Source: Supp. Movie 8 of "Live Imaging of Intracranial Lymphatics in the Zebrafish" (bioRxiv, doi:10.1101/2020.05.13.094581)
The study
The authors use confocal microscopy through the intact head of living, anaesthetised transgenic zebrafish to examine lymphatic vessels inside the skull, their development and their function.

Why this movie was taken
It is part of the work on immune cells and intracranial lymphatics. The fish is a living adult casper (pigment-deficient) triple transgenic, labelled 30 mm. Green is mrc1a:egfp (lymphatic vessels; the line also marks perivascular FGP cells). Magenta is shared by two reporters: lyz:DsRed2 (neutrophils) and kdrl:mCherry (blood vessels). Blue is 405 nm autofluorescence, which the paper uses to show skull bone. Left: fish drawing with a red mark and arrow on the head, colour key, and dorsal head overview with a yellow box. Right: large yellow-framed view, first a 3D rendering of confocal Z-stacks, then a time-lapse of a single Z plane. The change between them is a change of view, not a biological event. Frame interval and scale of the movie are not stated.

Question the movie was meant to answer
How do neutrophils behave in and around an intracranial lymphatic vessel over time?

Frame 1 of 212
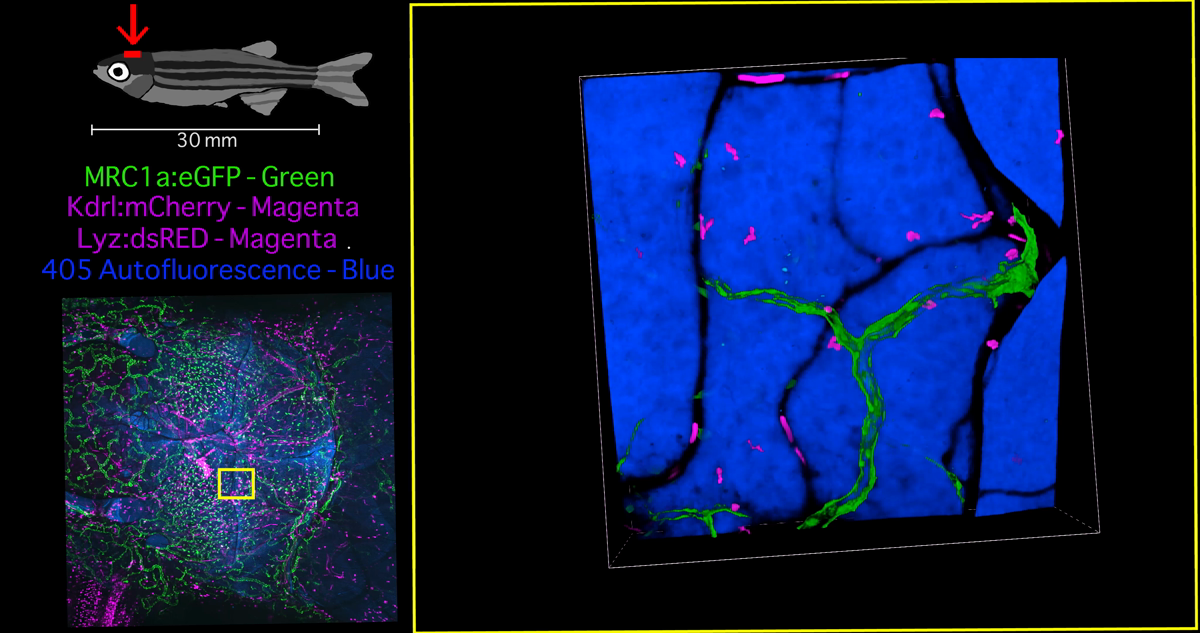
A lymphatic vessel runs through the skull region of a living adult zebrafish, with neutrophils scattered around it. Lymphatic endothelium, marked by mrc1a:egfp, forms a thin-walled, three-armed tube; its paired bright edges with a dimmer interior suggest a lumen. In other tissues, lymphatics take up fluid, macromolecules and immune cells and return them toward the veins, and their loosely joined endothelium can let leukocytes pass. Neutrophils circulate in blood, crawl amoeboidly through tissue, and may also enter lymph.

Autofluorescent bone fills most of the volume, cut by dark branching gaps that are probably vascular canals or grooves. One lymphatic arm ends at such a gap, and another broadens where several meet. Small, separate mrc1a-positive bodies along the gaps could be perivascular FGPs or lymphatic fragments.

The compact or lobed cells are most likely lyz-positive neutrophils, several with irregular outlines that suggest crawling. The smooth, elongated pieces inside gaps may instead be kdrl-positive blood vessel, since the two reporters share a channel. Neutrophils lie both away from the lymphatic and beside it, with a cluster near its broad end. This rendering cannot show whether any are inside; the single-plane time-lapse will test whether they move within, along or across its wall.

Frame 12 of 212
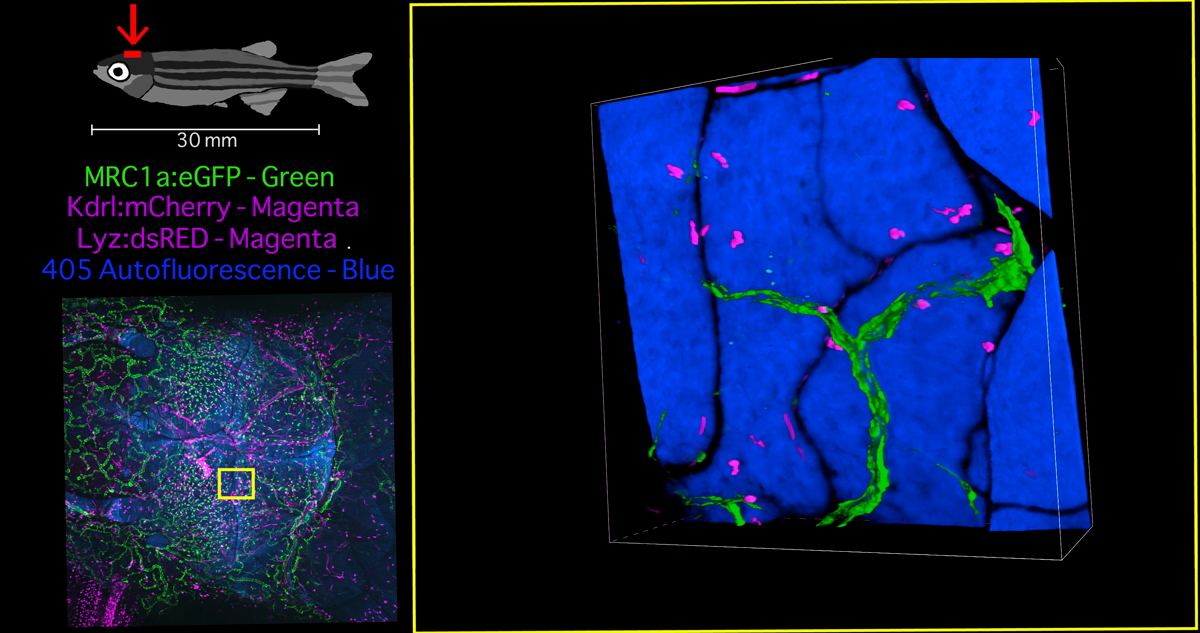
The tissue itself does not change over this interval. Lymphatic, neutrophils and bone turn together as one fixed volume, so no cell movement or drainage can be read from it, but the tilt does show which structures share a depth.

Two lyz-positive cells at the lymphatic's branch point stay against its wall as the angle changes, which makes true contact or close apposition more likely than chance overlap. It still does not show whether they lie inside the lumen, on the outer surface or partway through the endothelium. Neutrophils over the bone keep their lobed outlines from the new angle, as expected for cells paused or crawling when the stack was taken.

One earlier point weakens: the slender, probably kdrl-positive pieces that seemed to lie inside two lower gaps now separate from them and appear over bone, so they probably run at another depth. If they are blood vessel, that vessel need not occupy those gaps.

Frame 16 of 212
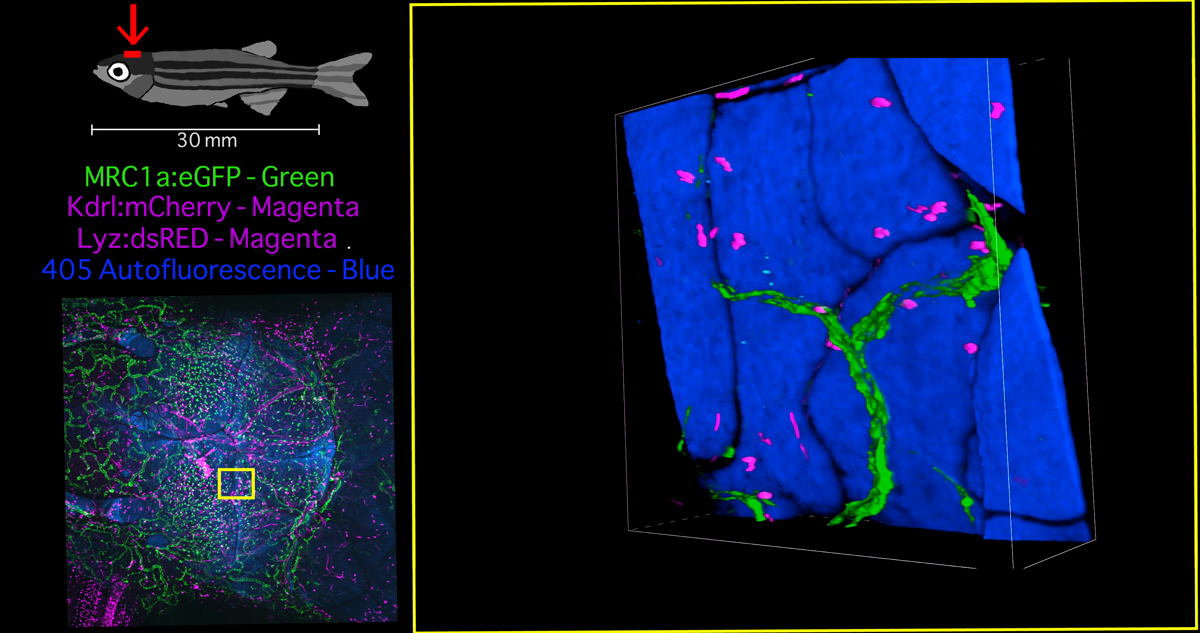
Nothing in the tissue moves yet: the lymphatic, neutrophils and bone still turn together as one fixed volume. The lobed cells keep their outlines and spacing, so there is no crawling or lymph flow to interpret.

The changing angle helps separate the two lyz-positive cells at the branch point. One stays on the near face of the mrc1a-positive wall, while the other remains partly tucked behind the tube. They therefore probably occupy different sides of the vessel, although a rendering of surfaces still cannot rule out a cell embedded in the endothelium or partly inside the lumen.

Faint, thin strands also follow the gap through this junction. Their line along the gap suggests a small kdrl-positive blood vessel, though elongated neutrophils are possible. This qualifies the previous note: the brighter slender pieces may lie elsewhere, but some gaps could still carry blood vessels. If so, neutrophils here could have a nearby blood source, but no cell is seen leaving one.

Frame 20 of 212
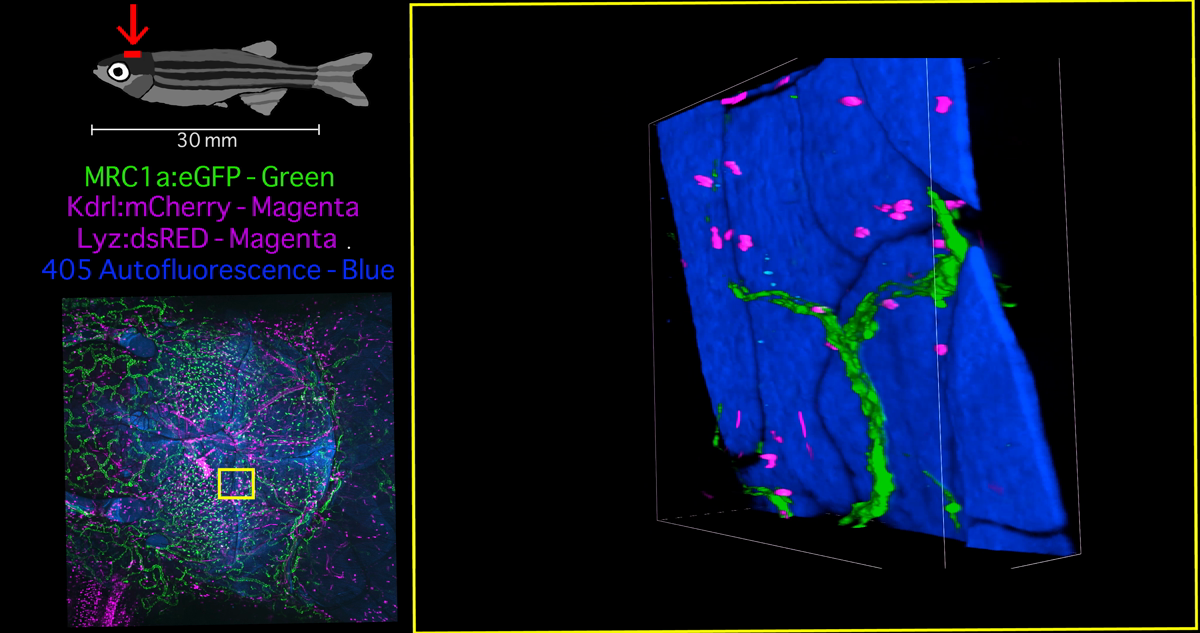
The tissue still shows no movement of its own. Lymphatic, neutrophils and bone turn rigidly together, and the neutrophils keep their lobed outlines, so nothing about crawling or drainage can be concluded.

The steeper angle does clarify the anatomy. The gaps narrow as they are viewed obliquely, so the bone is probably cut by clefts with real depth rather than by surface lines. The faint strands at the junction become harder to see as the cleft narrows, as expected if they lie recessed inside it; this modestly supports a small kdrl-positive vessel there, though flattened neutrophils remain possible. Small mrc1a-positive pieces emerge past the bone edge, apparently at another depth from the main tube, and could be separate lymphatic segments or FGPs.

Near the lymphatic's broad end, lyz-positive cells remain close to the wall, while the nearby cluster stays apart over bone. Neutrophils here therefore occupy both the perilymphatic space and the surrounding tissue, with none yet shown to be inside the lumen.

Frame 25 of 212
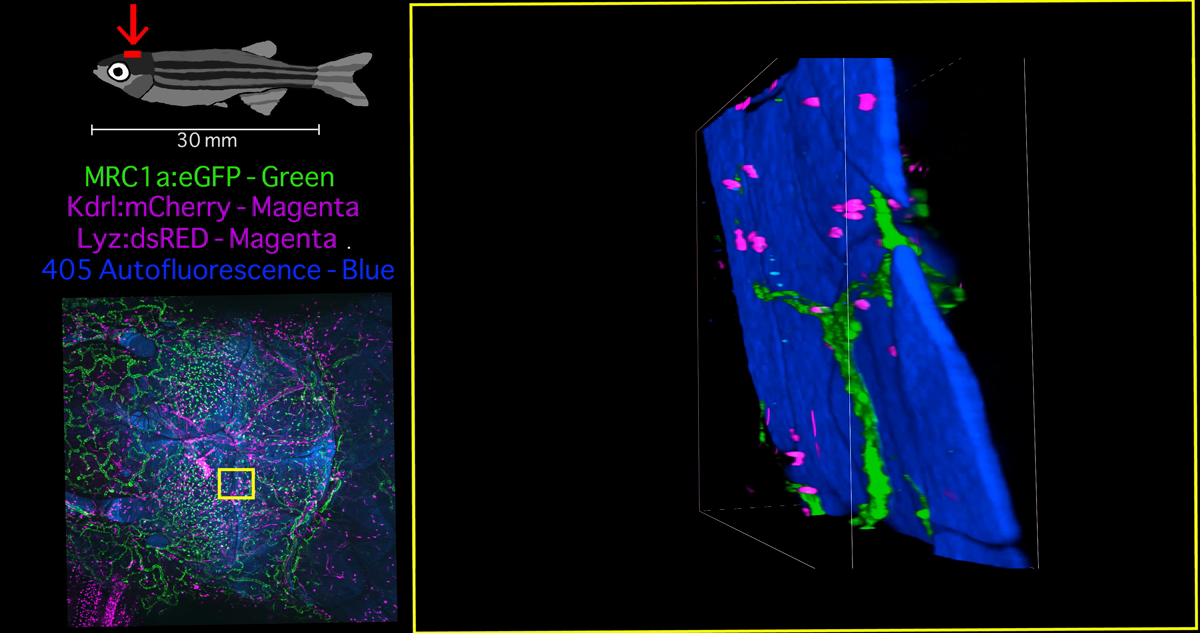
The living tissue still shows no movement. The neutrophils keep their arrangement as the fixed volume turns, so migration and lymph flow remain untested.

The steeper angle does suggest where the lymphatic goes. Its broad arm passes behind a bone edge at the cleft, and mrc1a-positive material appears on the far side, directly in line with it. The small pieces noted earlier past this edge therefore now look more like a continuation of the vessel through the bone gap, although separate FGPs remain possible because the far-side signal is too blurred to trace. If continuous, the cleft would be a passage linking lymphatic spaces on the two sides of the bone, and perhaps a route for fluid and immune cells.

A few small lyz- or kdrl-positive bodies also appear beyond the bone, so neutrophils or blood vessels probably occupy that side too. One isolated cell beside the vessel shrinks and dims with the tilt, as expected if it sits in a recess of the bone.

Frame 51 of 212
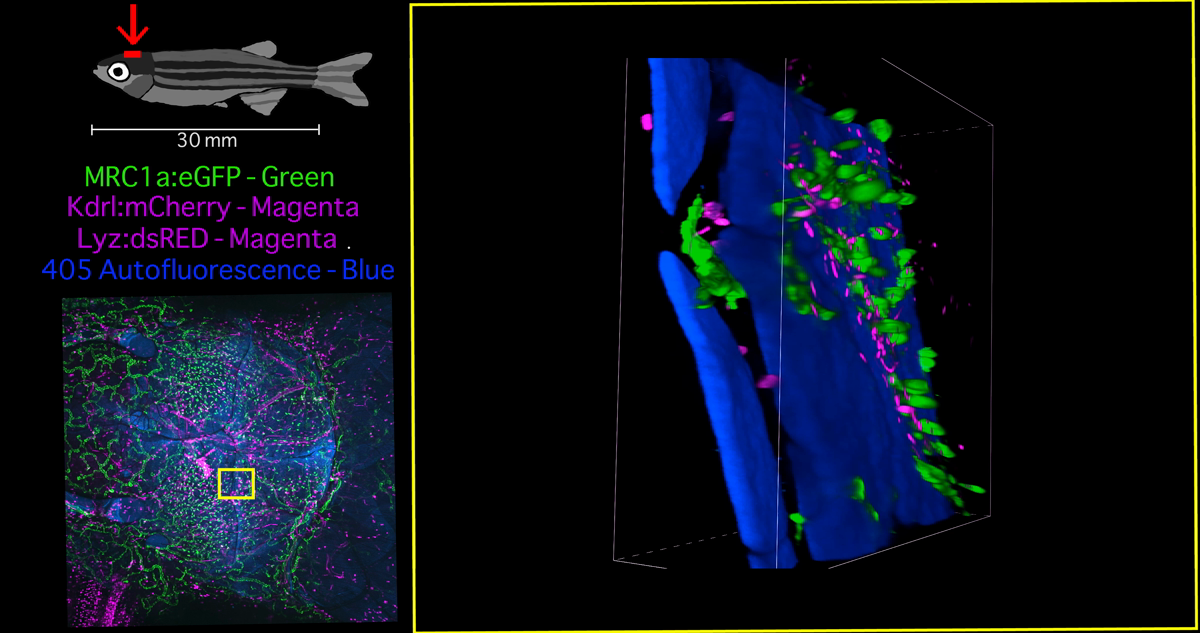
The tissue still does not move, but the volume has turned past edge-on and exposes what is probably the deep, brain-facing side of the skull, home to a different mrc1a-positive population. Here many separate, rounded bodies crowd along strings of slender lyz- or kdrl-positive pieces. The pairing fits FGPs lining small meningeal blood vessels; in other zebrafish work these perivascular cells take up waste but form no tube. Their stretched shapes are probably partly axial blur.

The lymphatic enters a break in the bright bone edge and bulges into a space between this bone and a second bony sheet, with several probable neutrophils beside it. This supports passage into the bone gap, which may lie between overlapping plates, and places immune cells at that opening.

The previous note needs correcting: much of the far-side mrc1a signal is separate, FGP-like cells, and no lymphatic link to the deep layer is visible.

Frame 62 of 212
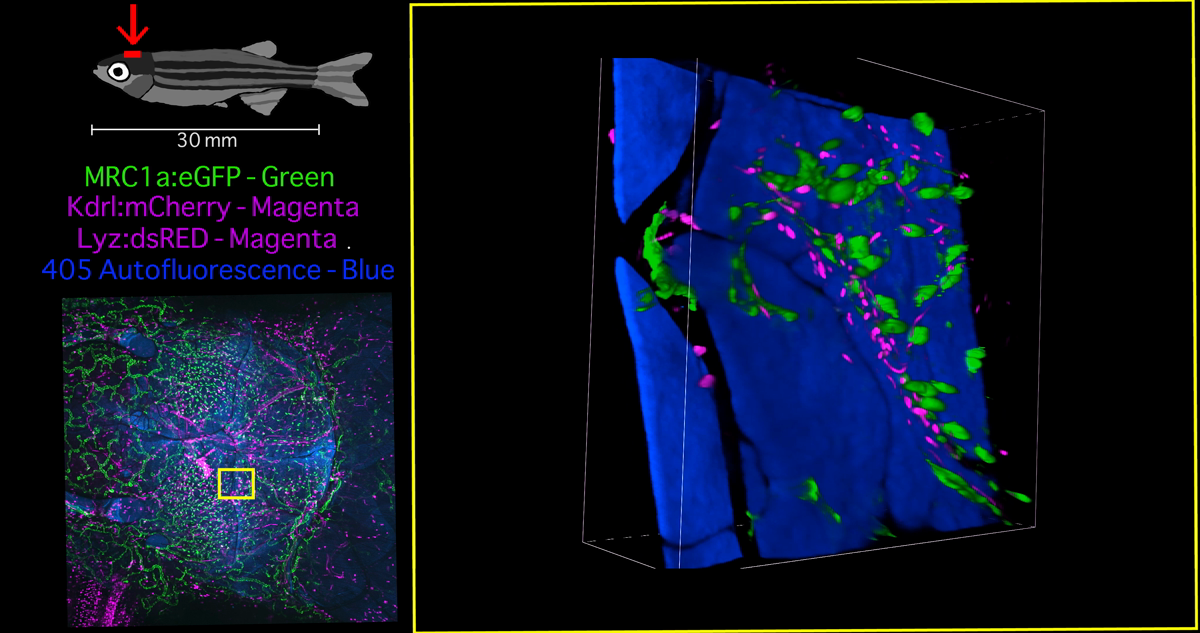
The tissue still shows no movement of its own. The fixed volume turns further, opening the probably brain-facing side of the bone and showing how its two mrc1a-positive populations are arranged. Separate, rounded FGP-like cells spread across this face. Many flank one oblique row of lyz- or kdrl-positive bodies, but others lie well away from it, so the pairing with a blood vessel is looser than the last note implied. The row itself resolves into short, discrete pieces, which could be a patchily labelled kdrl-positive vessel or neutrophils lined up in or along one.

The lymphatic differs: it remains a continuous, curved wall set in the opening between the two bony sheets. Probable neutrophils lie against its concave side, and two more sit along the same cleft, making this space a plausible corridor for them. A dimmer mrc1a-positive arc on the deep face is visibly separated from the lymphatic here; it could be FGPs along a curved vessel, or a separate lymphatic segment.

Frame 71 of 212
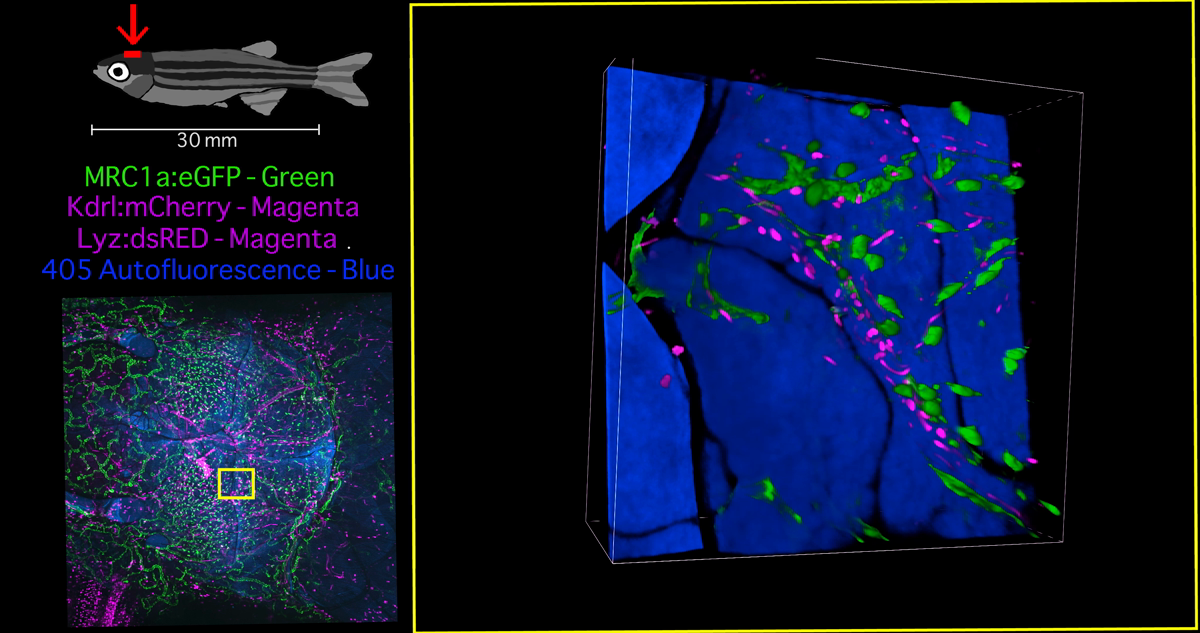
Nothing in the tissue moves on its own: cells and bone turn together, and the neutrophils keep their order along the row, so migration is still untested. The more open view suggests a third form of mrc1a-positive tissue on the deep face. The dim arc resolves into a slender, forked strand with two small lyz- or kdrl-positive bodies on it, one crossing it and one along its edge, which fits a small lymphatic segment better than a chain of FGPs. Further along, a larger branched, irregular mass looks continuous, though crowded FGPs could merge in the rendering. The earlier picture of mostly separate, rounded cells here was therefore too simple.

The oblique row shifts against the bone grooves as the angle changes and runs a different course from them, so it probably lies off the bone, perhaps in the meninges. Its pieces point in varied directions and one is hooked, which leans toward individual neutrophils clustered in a corridor, although a patchily labelled vessel remains possible. No connection from the cleft lymphatic to these deeper strands is visible.

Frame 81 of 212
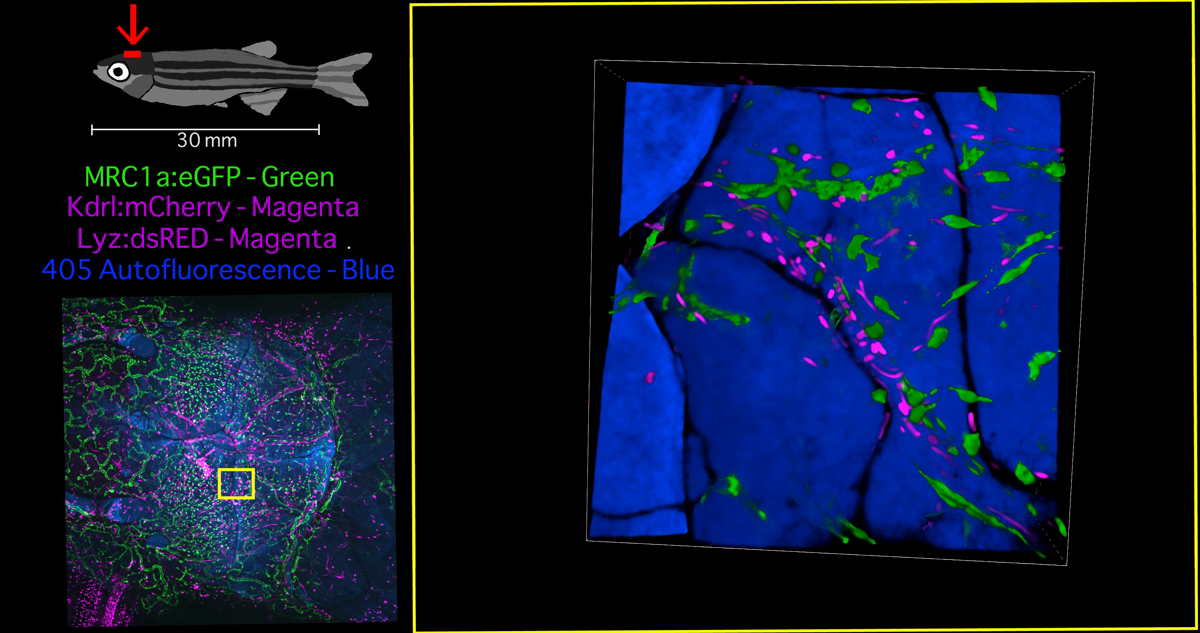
Nothing in the tissue moves on its own: cells and bone turn together toward a face-on view of the probably brain-facing side, so migration is still untested. The large mrc1a-positive mass reads as one broad, perforated band with a branched end. That fits a lymphatic better than crowded FGPs, which lie around it as separate spindles and rounded cells. Lyz-positive bodies hug its margin, and one shows dimly within its outline. It is a candidate for a neutrophil in the wall or lumen, though one lying behind a gap in the band would look the same.

Thin mrc1a-positive strands run alongside part of the oblique row, which therefore probably follows a vessel or perivascular tract rather than open tissue. Two slender lyz- or kdrl-positive bodies come into view only as the bone clefts face us, so they probably lie inside or beyond those openings. The forked strand now overlaps the cleft lymphatic, but a shared line of sight does not show that they join.

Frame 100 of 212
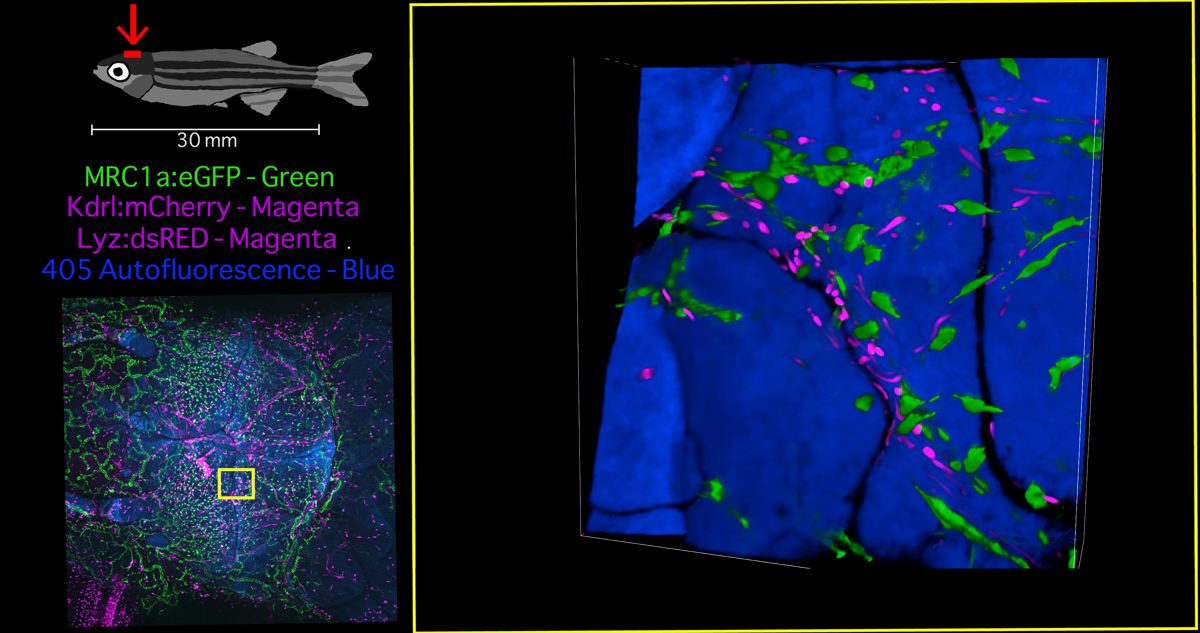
The tissue still does not move on its own: neutrophils, mrc1a-positive vessels and bone shift together as the fixed volume turns and enlarges, so crawling and lymph flow remain untested.

The new angle tightens the case for neutrophil-lymphatic contact. Along the broad, perforated mrc1a-positive band, one probable neutrophil stays set in the margin throughout the tilt, with a pale rim where the two signals overlap. A cell at a clearly different depth should have slid away, so it is probably pressed against the wall or embedded in it, though the lumen cannot be excluded.

The oblique row slides over the neighbouring bone cleft, supporting its position at another depth, but here it closely parallels that cleft, so my earlier claim that the two run different courses was too strong. Its compact bodies look like individual neutrophils, while a thin, smooth arc among them fits a small kdrl-positive vessel. The row may therefore be neutrophils gathered in or along a vessel. FGP-like cells remain separate spindles around it.

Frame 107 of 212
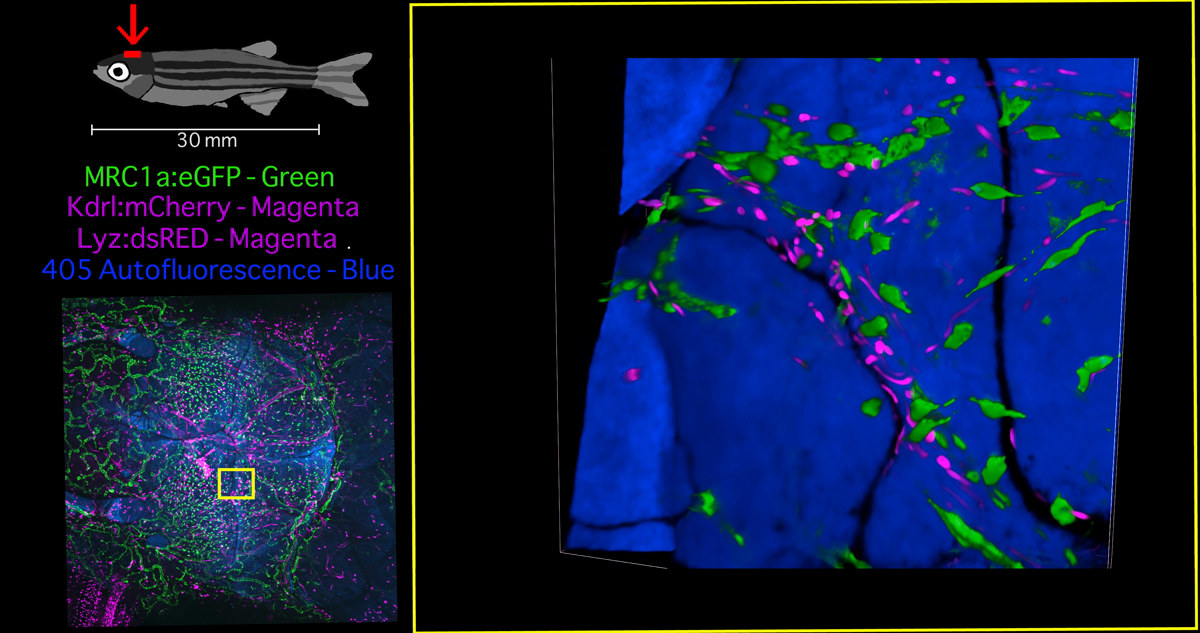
The tissue still does not move on its own: cells, vessels and bone turn slightly and enlarge together, so neutrophil crawling and lymph flow remain untested.

The closer view clarifies how the FGP-like cells sit. Away from the neutrophil row, several mrc1a-positive spindles lie nearly end to end along one oblique line, with small mrc1a-positive specks and slender lyz- or kdrl-positive pieces between or beside them. Cells strung out like this probably follow a thin, patchily labelled kdrl-positive vessel, although a broken lymphatic strand is possible. The line crosses the large bone cleft without bending, so it probably follows a meningeal path rather than the bone.

The compact neutrophil in the margin of the broad mrc1a-positive band keeps its place and pale rim, with a second cell just outside. This again favours contact with the lymphatic wall, but the small change in angle adds little about the lumen.

